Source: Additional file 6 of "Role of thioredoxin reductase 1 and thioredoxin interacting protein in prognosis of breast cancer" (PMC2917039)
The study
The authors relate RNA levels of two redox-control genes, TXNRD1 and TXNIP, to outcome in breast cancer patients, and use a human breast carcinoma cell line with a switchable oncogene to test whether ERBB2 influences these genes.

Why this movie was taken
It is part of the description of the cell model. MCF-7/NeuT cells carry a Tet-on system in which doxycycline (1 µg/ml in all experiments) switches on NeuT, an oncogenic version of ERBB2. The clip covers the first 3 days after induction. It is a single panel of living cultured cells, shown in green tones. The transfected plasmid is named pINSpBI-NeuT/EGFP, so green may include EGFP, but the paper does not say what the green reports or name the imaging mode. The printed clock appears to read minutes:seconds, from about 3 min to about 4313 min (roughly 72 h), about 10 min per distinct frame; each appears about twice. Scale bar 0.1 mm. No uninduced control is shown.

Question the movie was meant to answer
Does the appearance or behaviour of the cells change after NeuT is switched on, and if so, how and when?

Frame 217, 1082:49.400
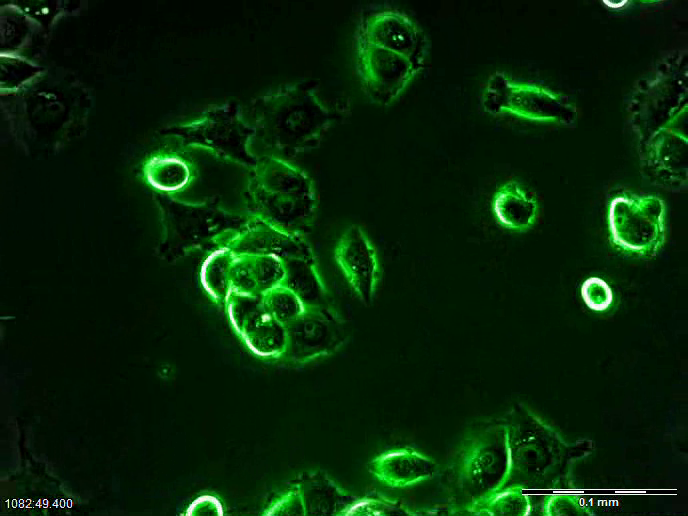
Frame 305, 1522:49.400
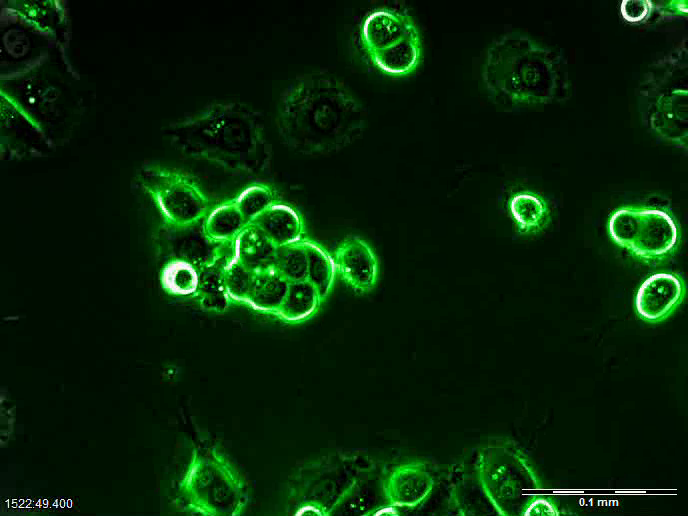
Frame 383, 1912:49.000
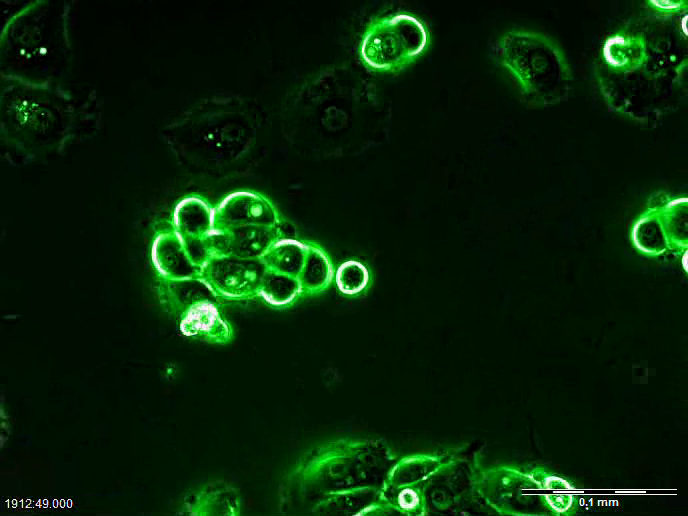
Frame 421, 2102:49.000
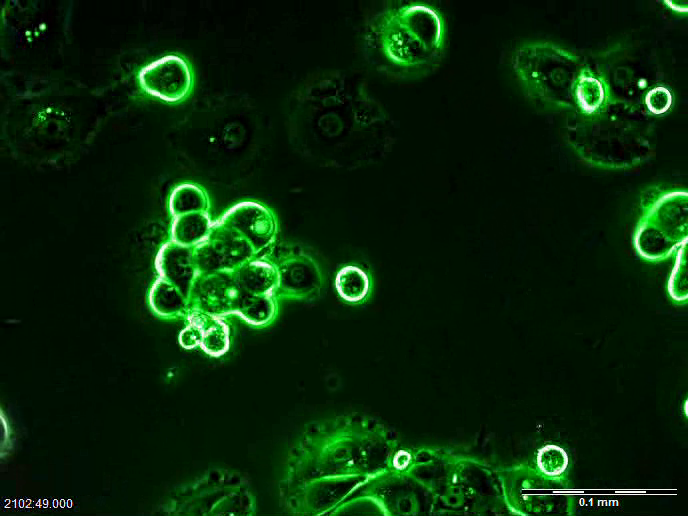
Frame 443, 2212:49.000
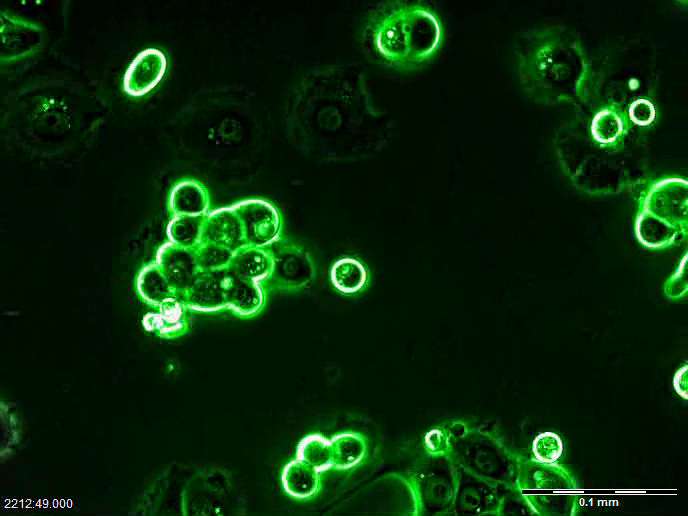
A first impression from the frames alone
Non-mitotic rounding behaves like a reversible switch, fast in both directions and independent between neighbours. Seen: individual cells round in about 20-40 min (near 36 h) and respread on a similar timescale (near 22 and 38 h) after hours as spheres. An upper-lobe cell spreads and retracts in about two hours near 66-68 h, while adjacent cells do not change. Inference: the speed is too fast for each switch to be a new expression step, so NeuT may move cells near a threshold where adhesion and tension are bistable, with noise tipping single cells. This differs from simple toxic detachment.

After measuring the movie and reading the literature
Cells ball up, and a few flatten again
In a film of breast cancer cells after an oncogene was switched on, one of seven balled-up cells that were followed flattened fully again and one did so partly, but neither changed quickly in both directions, so the film does not show a clean on/off switch.

What cannot be tested comes first: there is no uninduced control and no adhesion, RhoA or ERK readout, and too few events for dwell times. NeuT dependence and mechanism are therefore untested.

Reversible, non-mitotic rounding is real but seen in few cells. Of seven rounded cells followed, one respread fully and one partly. The clear case is the sphere beyond the island's right tip. It flattens in about 50 minutes near 38 h (ring score 234 to 61, frames 453-463), does not divide, and is flat in every later frame sampled, about 33 h. That excludes mitosis and terminal detachment for this cell. The upper-left cell rounds within one 10-minute interval near 17 h, loosens in steps over about 110 minutes, spreads only partly, and slowly rounds again by about 29 h. The right cell, the bottom three and a top-left sphere were not seen to respread, with uneven follow-up.

The switch description fails on its own terms. Fast in both directions: none of the two respreading cells. The tip cell took about 410 minutes to round; the upper-left cell was fast in and slow out. Of five scored rounding events, two were fast and direct, two slow, and one a jump followed by about 4.5 h on a plateau. Independence: it holds around the tip and upper-left cells, but the three touching bottom cells round within about 30 minutes. The upper-lobe 'flip' is a process put out and withdrawn in a crowded island.

Measurements against my reading: the bottom cell's jump is switch-like (143 to 236 in one step, 17% intermediate), the upper-left cell's first rounding is equally abrupt, and a badly anchored sphere gave false intermediate scores, so the 29-36% intermediate times are weak evidence. The tenfold rise in halo area coincides partly with a rise in image brightness.

The best explanation, inferred, is loss of adhesion relative to tension, with occasional re-attachment. Partial de-adhesion makes ordinary interphase cells round within about 15 minutes, and they can respread (PMC10165398); plated spheres start spreading within minutes (PMC6369430). Fast steps therefore do not require a bistable circuit, though they do not exclude one.

The paper mentions phenotypic changes and a senescence transition only. Figure 5 is bulk data, and Additional files 7 and 8 contain no morphology. What is left as new is small: one oncogene-expressing cell line, one cell that fully re-attached.

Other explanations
(a) Bistable single-cell switch near a NeuT-set threshold, as proposed. For: sharp changes of 10-50 min in tip (out), upper-left (in), right (first step) and lower-left trio cells; 1 cell goes round, spread, round. Against: 0 of 2 respreading cells is fast both ways; long intermediate times in 3 of 4 scored cells; the trio flips together; no cell makes two full round trips. Neighbours do stay unchanged beside the tip and upper-left events, so independence holds there and fails in the trio. Not excluded, since dwell times and hysteresis could not be tested. About 10%.

(b) Mitotic rounding. For: early mitosis looks alike (frames 45-57). Against, for the 2 respreading cells: hours-long dwell and one cell afterwards. The bright middle cell of the trio is not excluded as mitotic or dying. About 3% for those 2 cells.

(c) Toxic, light-induced or apoptotic detachment. For: bright textured bodies near the island; no control for 72 h of imaging; 5 of 7 followed cells were not seen to respread. Against: the tip cell looks intact about 33 h after respreading, which is 1 cell. About 12% as main cause.

(d) Ordinary MCF-7 shape change or culture conditions unrelated to NeuT. For: no control. Against, weakly: halo area is low for about 10 h and then climbs, but that could also follow culture age or display change. About 15%.

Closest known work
Nearest opened: PMC10165398, Dynamics of cell rounding during detachment. Same: interphase cells round in about 15 min after partial loss of adhesion, actomyosin-driven, and can respread. Differs: HeLa, Accutase, no oncogene. Left as new: only that 1 of 7 followed rounded MCF-7/NeuT cells fully respread and stayed flat for about 33 h, and that its inward path was slow and its outward path fast.
PMC7614879 (opened): inducible oncogenic Ras, through ERK, changes adhesion and speeds respreading in MCF10A; differs - cells leaving mitosis.
PMC6369430 (opened): spherical plated cells start spreading one by one within minutes; differs - freshly plated fibroblasts and endothelial cells.
PMC7547737 (opened): cytostatic ERBB2 signalling; no rounding in the passages returned.
PMC7281393 (opened): amoeboid invasion and MALAT1; no match for time-lapse, reversible or bistable.
PMC10416804 (abstract only) and PMC9448780 (abstract only): amoeboid switching in melanoma; mechanical bistability in fibroblasts.
Source refs 3 and 4, which first describe this cell line's senescence, were not found in the open corpus, so an earlier description of rounding there is not excluded.

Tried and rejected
Watershed area tracking merged the tip cell with the island after about frame 301 and was discarded. It was replaced by a ring score with hand-placed anchors and a flat control. The top-left sphere control was badly anchored (scores 120-229 on an obvious sphere), which shows that anchor error alone can produce intermediate scores; the tip cell's own sphere phase is the positive case. Neighbouring halos may also lift the tip and upper-left scores. The intermediate percentages are therefore weak evidence against two states; the frames themselves are the stronger evidence. Jitter or a cut as cause of the fast steps was rejected, as other cells are unchanged across the bottom event. The top-left sphere enters already round, so it is not a rounding event. Not run: whole-field census, dwell-time statistics.

